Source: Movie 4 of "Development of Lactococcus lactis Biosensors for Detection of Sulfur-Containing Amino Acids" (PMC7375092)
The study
The authors build strains of the bacterium Lactococcus lactis intended to report methionine or cysteine, and test how their growth or fluorescence relates to the amount of amino acid in the medium.

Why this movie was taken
It is one of four movies comparing two cysteine reporter strains (WTcys and MGcys) at low (0.07 mM) and high (1 mM) cysteine. This one shows MGcys at 1 mM cysteine. MGcys carries gfp under the cys promoter, which drives the operon of a putative cysteine transporter, in a background lacking peptide transport systems (Opp and DtpT). Green fluorescence therefore reports cys promoter activity. Washed cells were spotted on a thin layer of agarose-solidified chemically defined medium with 0.07 mM methionine, and filmed at 30 °C with a 60× or 100× objective. Single panel: bright-field (grey) overlaid with GFP (green). Frame interval, total duration and scale are not stated, and no clock is printed.

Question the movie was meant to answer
Do these cells grow and express GFP from the cys promoter at this cysteine concentration, and how does the signal vary over time and between cells?

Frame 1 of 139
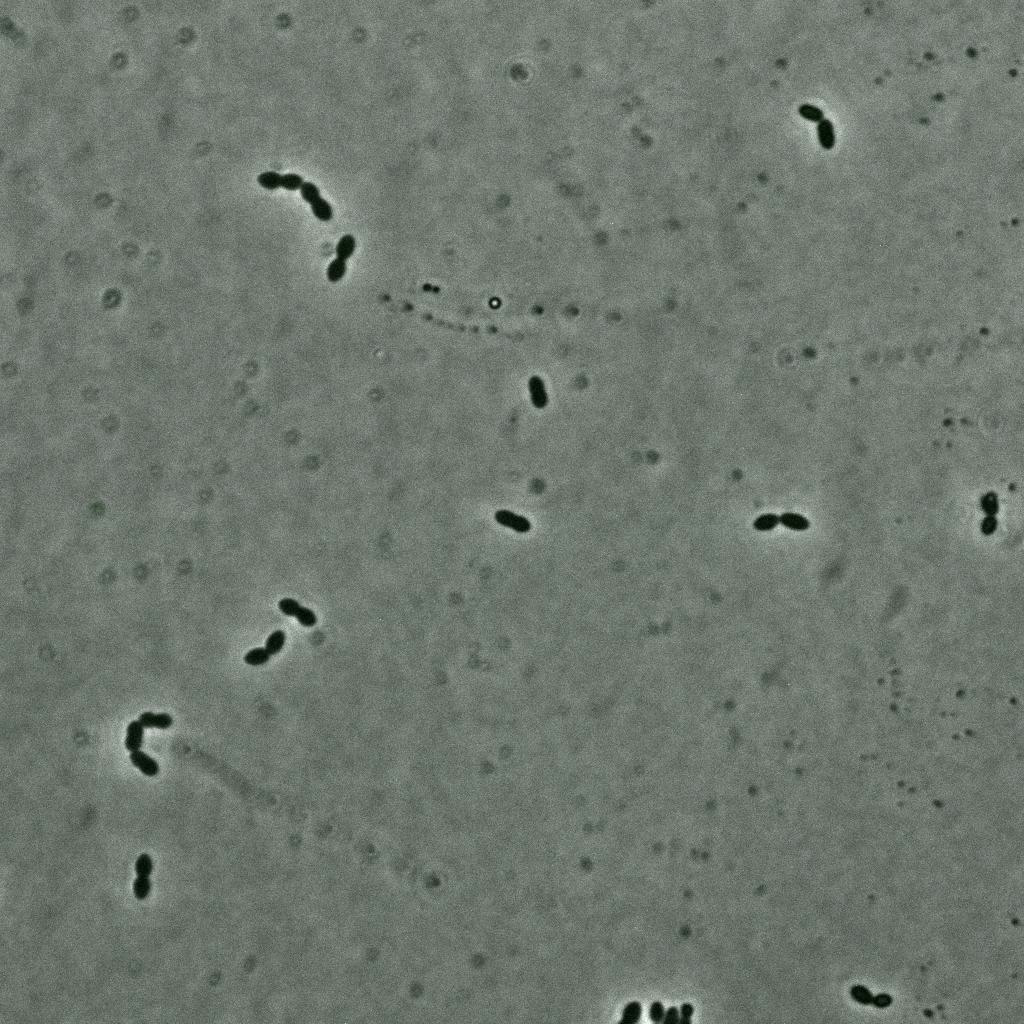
Lactococcus lactis is a non-motile, ovoid Gram-positive bacterium. Each cell elongates slightly, then builds a septum across its middle, and daughters that stay joined form pairs and chains. MGcys lacks Opp and DtpT, so it should depend largely on free amino acids imported from the medium rather than on peptides. Its cys promoter normally drives the operon of a putative cysteine transporter and here also makes GFP. In L. lactis, the regulator CmbR is known to activate many sulfur-amino-acid genes when cysteine is scarce; if the cys promoter follows that logic, 1 mM cysteine should keep it weak until cells deplete their supply. The movie tests whether that holds while the cells grow, and how evenly.

For now the population is a sparse set of founders, with no microcolonies yet. Most are pairs, some short chains, and several cells are pinched at mid-cell, so they were caught at different stages of division; one frame cannot show whether they are growing. Almost no reporter is present: at most a trace above the evenly tinted background in the sharply bent pair far to the side, which could be carry-over from the preculture or basal expression. That fits low promoter activity, but GFP also needs time and oxygen to mature.

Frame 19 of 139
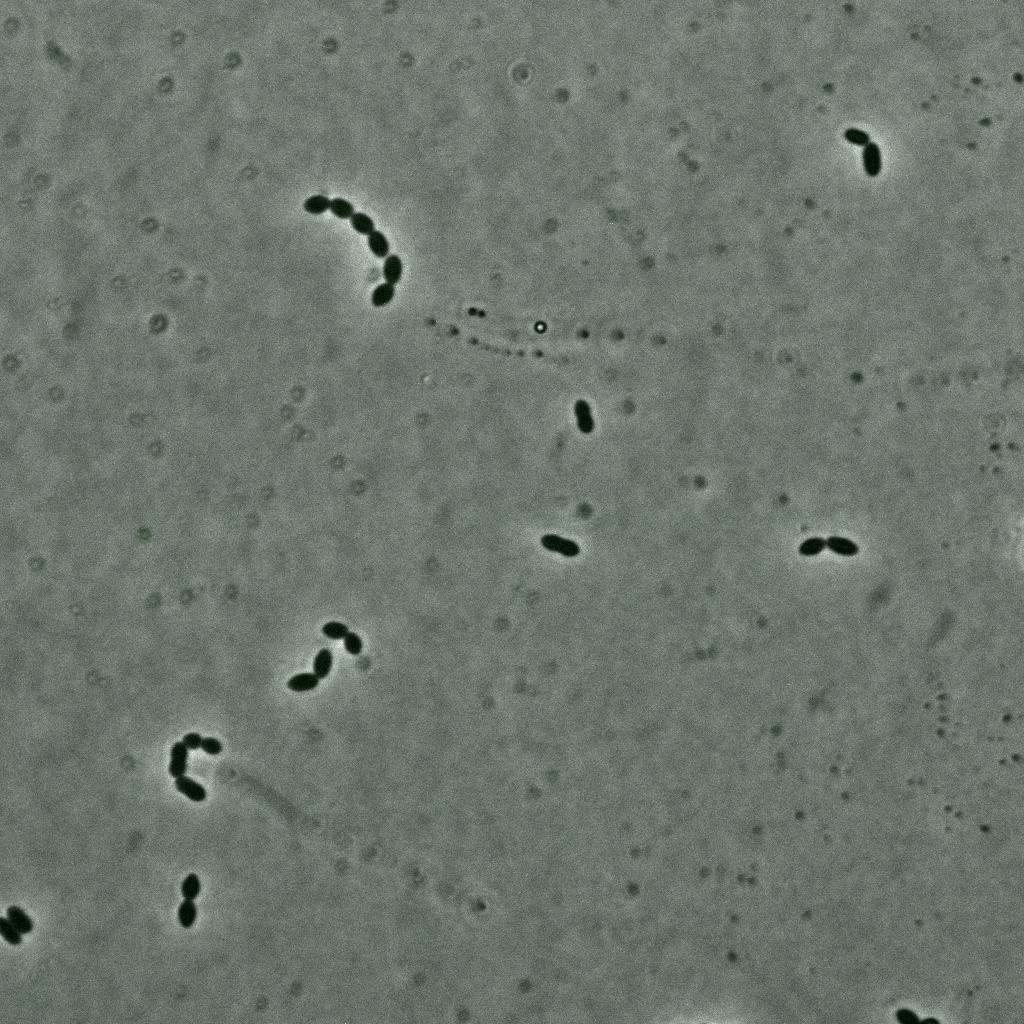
Some founders are now finishing divisions that were already under way, which shows the population is active, though unevenly so. In the four-cell chain the constrictions deepen and the cells spread along its axis, until its end meets the neighbouring pair and the six form one arc. In two other places, one end of the hooked chain and a nearby pair, sisters that lay almost straight now bend at a narrow joint. The septal wall there has probably been split and remodelled into two rounded poles that still hold together.

The two isolated, pinched cells and the bent pair off by itself barely change, so lag or growth rate probably differs between founders. Total cell length rises only modestly, and much of this looks like completion of earlier cycles rather than new rounds, as might be expected while washed cells adapt to the defined medium.

No cell shows GFP above background, which remains consistent with low cys promoter activity at 1 mM cysteine.

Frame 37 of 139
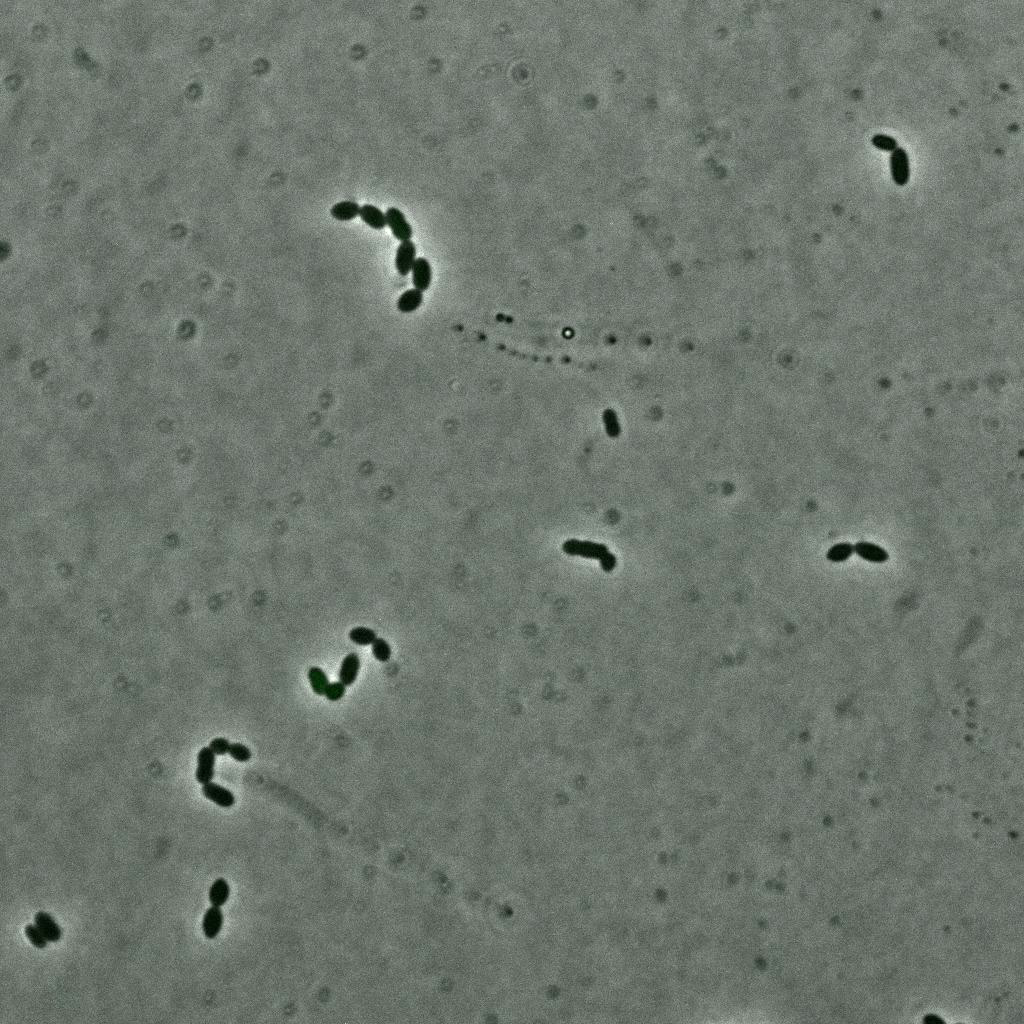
The cys promoter is now clearly on in at least one cell despite 1 mM cysteine, so expression starts cell by cell. The end cell of the short chain above the hooked chain gains GFP gradually as it lengthens and constricts. It then folds sharply at the new septum, leaving two GFP-containing daughters. Because the signal rose before the fold, both daughters probably inherited GFP. The adjoining sister is much dimmer, and the pair beside it stays dark.

Such close neighbours meet nearly the same medium, so the difference probably lies inside the cells: cysteine pool, transporter or regulator level, or reporter copy number. Faster growth could drain the cysteine pool and relieve repression, but growth alone is not enough: one isolated pinched cell lengthens and bends into three lobes with little GFP.

In the six-cell arc, the middle cells elongate and buckle the chain, with faint GFP appearing. The hooked chain and the other isolated cell barely change, so growth remains uneven.

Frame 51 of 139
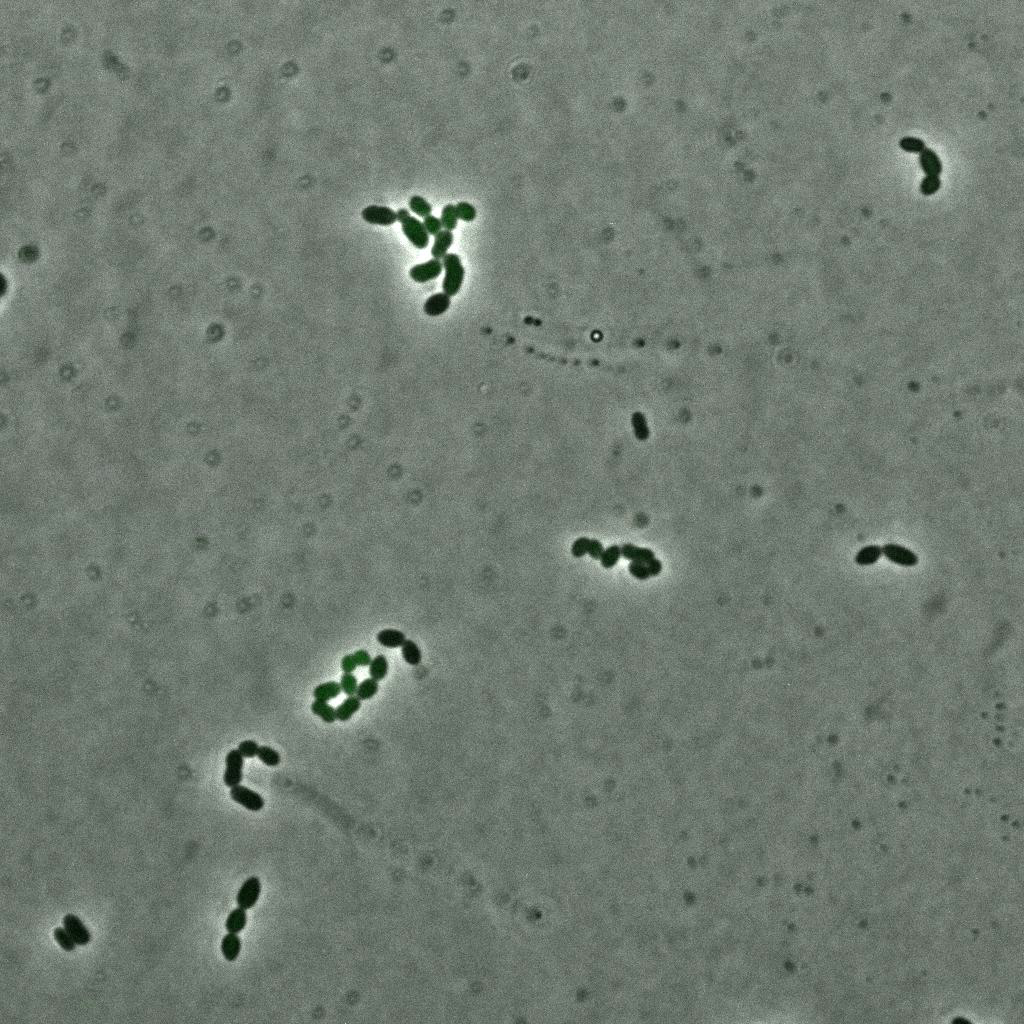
Growth and GFP now go together: the lineages that multiply are the ones accumulating reporter. The first GFP-positive chain grows from three cells to about nine, folding into joined loops because dividing sisters stay attached and hinge at their septa. Signal persists in the daughters, including those of the formerly dim sister. Inherited GFP alone would be diluted by this much growth, so synthesis probably continues. In the six-cell arc, the middle cells divide and buckle outward with clear GFP, while both end cells stay darker and lag.

The isolated three-lobed cell becomes a folded chain and gains weak GFP late. Two other founders also wake: the pair beyond the hooked chain and the bent pair far to the side each become three cells, with only weak GFP. So growth can run ahead of the reporter, perhaps through promoter delay and GFP maturation. The hooked chain, the small pinched cell, the pair touching the loops and the remaining isolated pair hardly grow and remain dark.

Faster cysteine use could derepress the promoter, but slow cells may just make little protein, so darkness need not mean ample cysteine. Growing cells also look paler in bright-field, which may exaggerate their GFP.

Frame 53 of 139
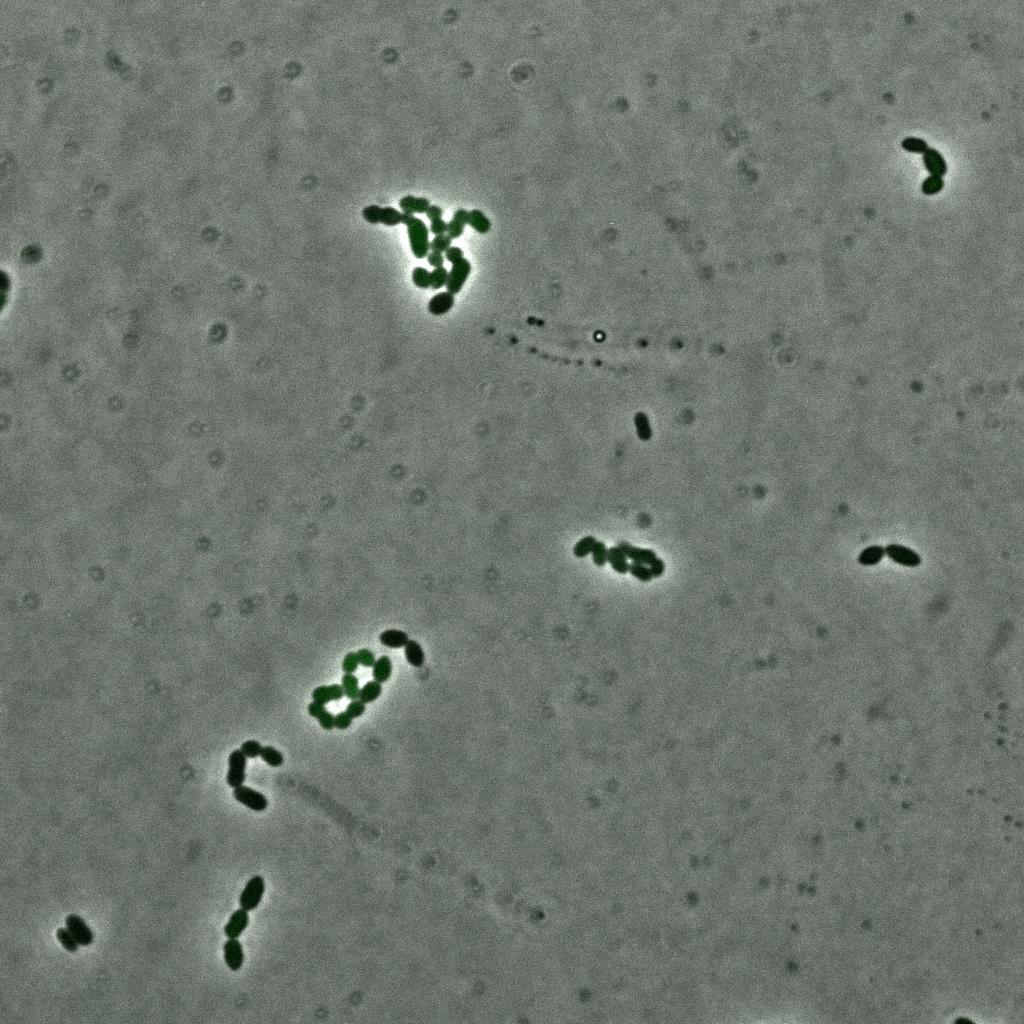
The growing lineages move through another set of divisions, while the quiet founders stay quiet. In the former six-cell arc, the outward-buckled middle cells pinch into pairs, one of them bending at its new joint, and further constrictions turn the cluster's centre into a string of short, rounded cells. The looped chain also gains constrictions and its lower ring widens, as expected when attached cells lengthen within a closed path. The three-cell chain beyond the hooked chain keeps lengthening with weak GFP.

The arc's darker outer end cell now constricts at mid-cell too, while the opposite end cell stays undivided. The constricting cell was therefore delayed rather than arrested, and it is dividing with little GFP. This supports the idea that reporter can trail growth, though weak promoter activity in that cell would look the same.

GFP in the dividing cells does not visibly fade as their volume increases, so synthesis probably roughly keeps pace with dilution. The hooked chain, the small pinched cell and the pair touching the loops barely change and remain dark.

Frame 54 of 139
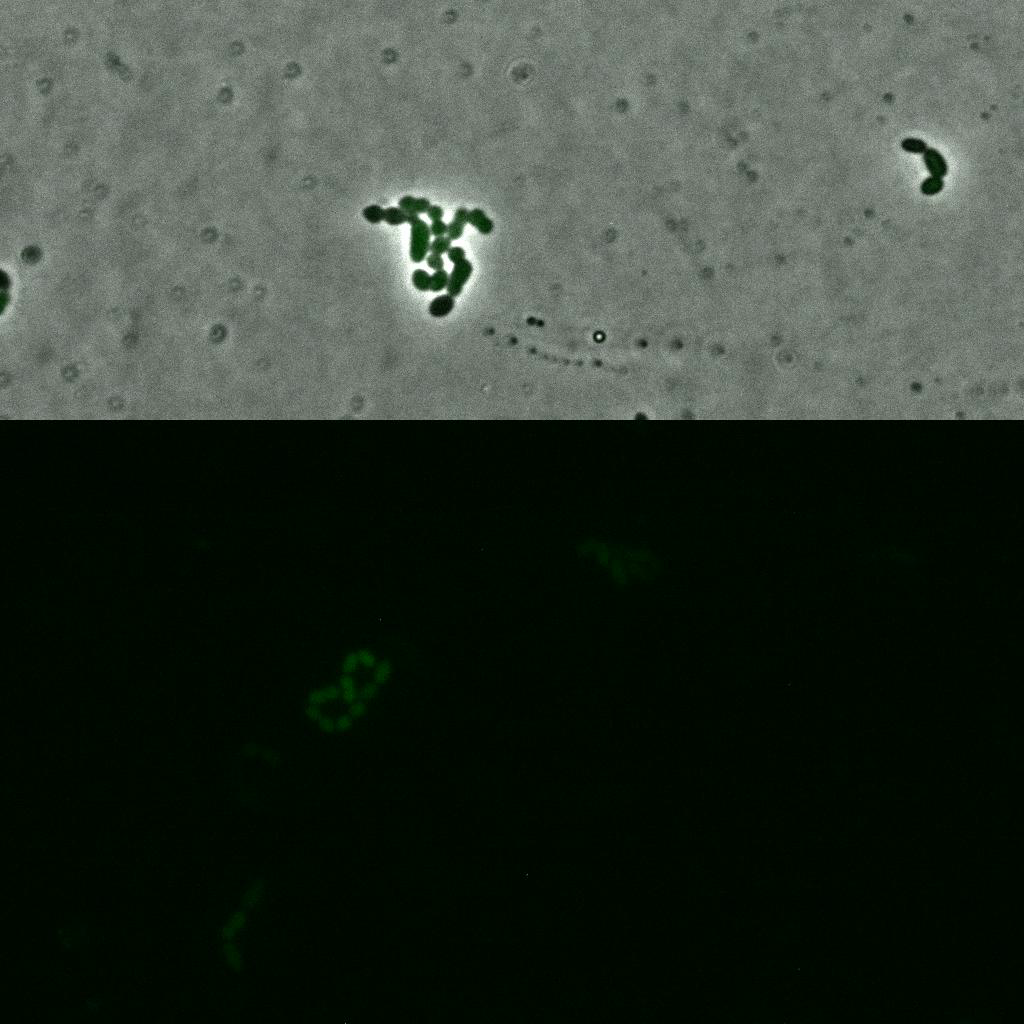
Reporter level is not simply tied to growth, and this frame shows it because bright-field is missing from the lower part of the field, leaving GFP alone. There the looped chain carries by far the strongest signal, fairly even from cell to cell, so its GFP was not an artefact of pale cell bodies. The folded chain has been growing at least as fast but is less than half as bright. The chain beyond the hooked chain, still dividing, has clear but uneven GFP. Two cells of the hooked chain, which has hardly grown, glow very faintly, a signal easily missed against dense cell bodies. The pair touching the loop and the small pinched cell show essentially none.

Promoter activity, or capacity to make protein, probably varies between founders partly independently of division. In the former arc, where bright-field remains, growth continues modestly: the delayed end cell's constriction deepens and its two halves round up.

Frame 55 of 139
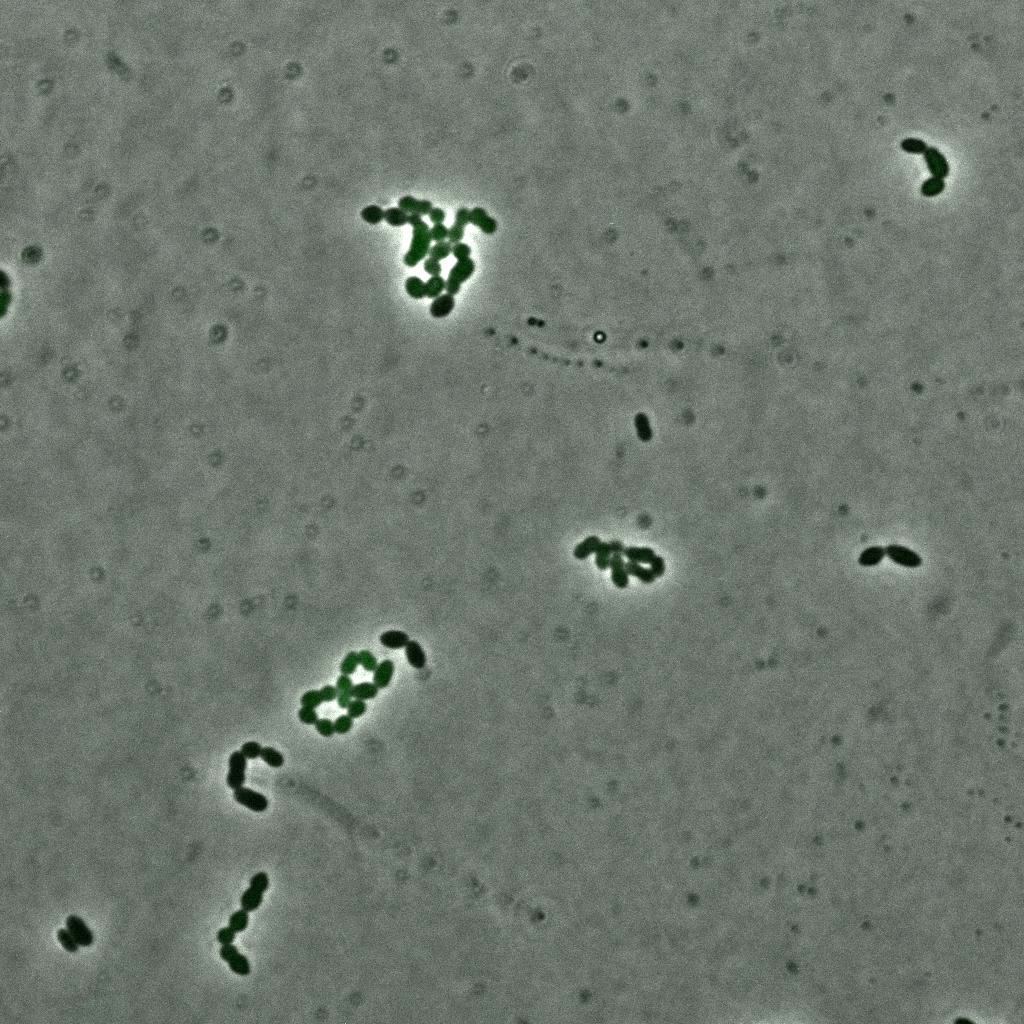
The fast lineages keep growing, and attachment turns that growth into bending. In the former arc, the long cell on its inner side bows and its free end swings outward, while the short cells nearest the undivided dark end cell are pushed away from the centre, opening a gap. The cells probably lengthen between joints that still hold, so the chain buckles rather than sliding apart. The delayed, dim end cell at the other side pinches down to a thin waist between two round halves, completing its late division.

With bright-field back, the chain beyond the hooked chain shows about six lobes, each GFP-containing unit being pinched near its middle, so reporter and division go together there. The dark pair beside the bright loop remains the best contrast: it has nearly the same surroundings but little growth or reporter. The return of bright-field means apparent GFP differences from the last frame are not changes in promoter activity.

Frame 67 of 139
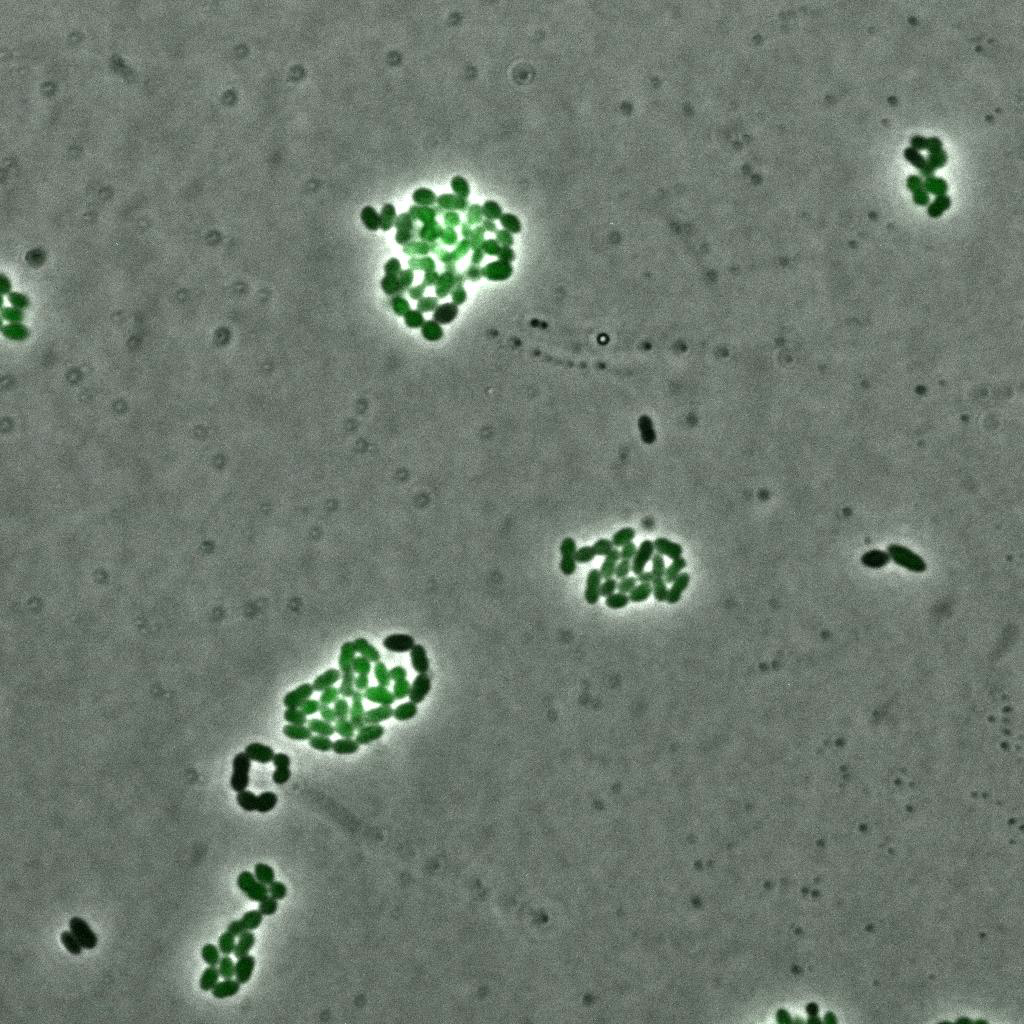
The founders' chains are becoming microcolonies: dividing cells, doubling in area about every 8 to 15 frames in the fast lineages, fill the arc's gaps and both rings of the loop, so attached growth that first made buckles now packs cells into compact rafts. GFP rises in most multiplying lineages despite this dilution, so synthesis outpaces growth, and in most lineages the rise steepens over the last few frames. The arc's centre looks brightest, but scattered light and possibly overlapping cells inflate that. The equally packed folded chain stays dimmer, so crowding alone does not set the level. A falling internal cysteine pool or cysteine oxidation in the medium might relieve repression; neither is measured here.

The chain far to the side divides repeatedly and gains GFP, while the hooked chain finally wakes and divides into a nearly closed, still dim ring. One cell of the pair beside the loop has apparently divided with little GFP, so that pair no longer serves as my non-growing contrast. The isolated bent pair is more telling: one sister gains GFP while barely lengthening, the other stays dark. The small pinched cell remains inactive.

